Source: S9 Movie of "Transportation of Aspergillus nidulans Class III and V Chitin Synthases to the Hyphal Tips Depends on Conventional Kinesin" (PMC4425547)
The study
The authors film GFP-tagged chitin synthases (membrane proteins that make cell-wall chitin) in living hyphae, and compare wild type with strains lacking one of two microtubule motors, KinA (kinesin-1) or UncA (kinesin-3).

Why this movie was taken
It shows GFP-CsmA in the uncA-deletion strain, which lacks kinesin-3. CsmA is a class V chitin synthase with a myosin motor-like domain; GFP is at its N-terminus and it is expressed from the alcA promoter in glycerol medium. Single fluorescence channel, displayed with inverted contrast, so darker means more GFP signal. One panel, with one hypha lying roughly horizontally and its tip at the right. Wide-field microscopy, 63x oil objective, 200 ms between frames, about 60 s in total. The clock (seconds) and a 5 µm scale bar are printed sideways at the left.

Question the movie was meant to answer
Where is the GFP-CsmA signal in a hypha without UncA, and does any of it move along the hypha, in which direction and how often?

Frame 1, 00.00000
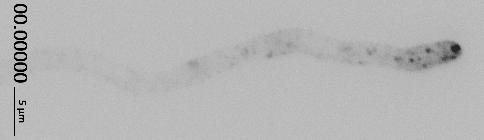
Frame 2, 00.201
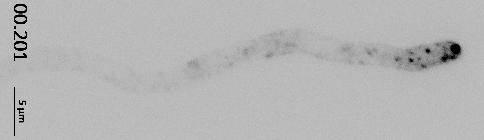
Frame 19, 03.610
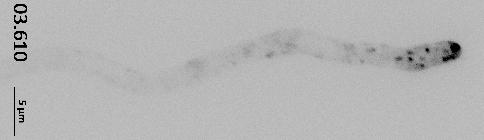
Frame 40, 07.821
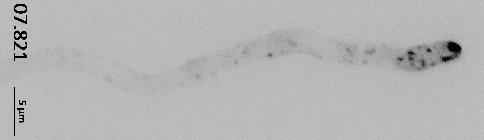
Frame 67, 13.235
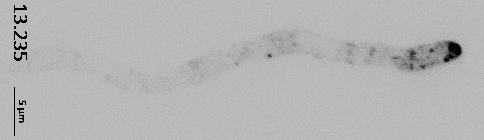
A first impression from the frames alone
Fast CsmA runs are missing in both directions without the tipward motor, yet the apical pool persists. Seen: the apex stays strongly labelled for 60 s while no sustained fast run can be followed in the shaft in either direction. My earlier comparison found fast runs both ways in the wild-type movie. Known: kinesin-3 drives only plus-end travel and dynein drives the return. Losing one motor removes both directions, so CsmA may ride a shuttling endosome-like carrier that must reach plus ends before dynein can load, or the two motors may depend on each other. The persisting pool then implies another supply (small dim vesicles, perhaps on KinA) or slow turnover with local recycling. The movie cannot separate these.

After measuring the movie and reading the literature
Fewer chitin-synthase runs without kinesin-3, tip pool stays
In one filmed fungal thread lacking a tipward motor, the fast two-way traffic of a wall-building enzyme seen in one normal thread is not detectable while the enzyme stays concentrated at the tip; the source paper counted more threads and found a drop to about 40%, not a complete loss.

The tests that would settle the mechanism (endosome or dynein co-imaging, bleaching the tip, a double mutant) cannot be run on these files. What follows concerns one hypha per strain.

In A. nidulans, GFP-CsmA sits in a bright pool at the tip and in spots along the hypha. The first reader said that without kinesin-3 (UncA) fast runs vanish both ways while the pool persists.

Seen: in the wild-type hypha single spots shuttle for many micrometres and reverse repeatedly; in the uncA-deletion hypha shaft spots stay put or creep. Between 7 and 30 µm from the tip and above 1.15 µm/s, a matched filter gave 13 hits away and 10 toward in wild type and none in the mutant. After adding noise to the wild-type movie up to the mutant's level, 7-8 and 6-7 hits remained, with none in its shuffled control. The difference between these two hyphae is therefore not noise.

Against the strong wording: at lower score and speed cuts the mutant has 4 and 5 hits, partly jitter, and tracks near 0.9 µm/s and slower can be followed. Dim synthetic runs were mostly missed, 21-42% recovered at moderate and 0% at low contrast, though bright ones were found at 88-100%, also after recompression. The ChsB pair points the same way only weakly (2/1 against 0/0; at the lower score 6/2 against 0/2). 'Missing' should read 'not detected at bright, fast level in this hypha'. The tip pool stays within about 10% over 60 s but is partly clipped, so turnover is unknown.

The paper already reports this with better numbers: 2.2 and 2.1 CsmA events per minute without UncA against 5.7 and 5.2, at unchanged speed (Figs 4A, 5A), runs drawn both ways in Fig 3B, near-normal tip localization in Fig 2, and a CsmA band not weaker in the mutant (S3 Fig). S9 is a low-end example; the paper's spread makes such hyphae expected.

Untested: why the return leg falls too. The authors suggest recycling or an indirect endosome defect. Kinesin-3 carrying endosomes outward and dynein loading at plus ends is known, so a two-way fall is expected if part of CsmA rides endosomes, which is inferred. A tip pool kept by recycling is shown for ChsB, not for CsmA. As a finding, it is ordinary and in print.

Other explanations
1. Total loss of fast CsmA runs without UncA: about 5%. Against: Figs 3B and 4A show runs both ways. For: only that S9 itself shows none clearly.
2. Detection alone (S9 noisier and compressed): about 5% as sole cause. Against: wild type degraded to the same noise keeps its hits, bright synthetic runs survive recompression. For, as a contributor: dim runs are mostly missed.
3. Chance hypha-to-hypha variation in this pair: likely contributes. The paper's SD in the uncA deletion (1.8-1.9) nearly equals the mean, so near-zero hyphae are expected; S5 hits come mostly from about three tracks.
4. Direct motor interdependence on one carrier rather than carrier shortage at plus ends: about 20% as main mechanism, untested. In A. nidulans both motors are bound to endosomes together.
5. Indirect effect of disturbed endosome traffic: about 25% as main mechanism, untested, named by the authors.
6. Lower expression, focus loss or bleaching: unlikely.

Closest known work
Nearest: PMC4425547 (opened, source): the same result counted over more hyphae; differs in that runs are reduced, not missing. Nothing is left as new in the observation.
PMC4148197 (opened, review): kinesin-3 and dynein move early endosomes both ways, with plus-end dynein loading; same logic for endosomes, not CsmA.
PMC5880334 (opened, passages): A. nidulans ChsB stays polarized by recycling through the TGN, independent of RAB5. It cites Peñalva 2017 (PMC5385943, not openable, title only): RAB11 secretory vesicle transport is independent of kinesin-3.
PMC3282709 (opened, passages): UncA-tail vesicles move both ways; UncA vesicles also carried by dynein.
PMC7967022 (opened, passages): class V chitin synthase motility in Zymoseptoria; no kinesin-3 result in the passages returned.
Schuster 2012 on Mcs1 in U. maydis not opened; the source cites it as kinesin-3 independent, which speaks against a general rule. PMC3216330 tried, not openable.

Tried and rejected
Counting all hits above 0.9 µm/s was rejected as the main measure because static-spot jitter scores at the low-speed end; the lower-cut numbers are reported since they go against 'missing'. Apical turnover was not compared between strains, since display scaling, saturation and bleaching differ. S7 was not counted (500 ms interval). Fig 3B as the kymograph of S9: does not match. Extra noise as the cause of the S5/S9 difference: rejected. The first plotting run failed on array shape and was redone.

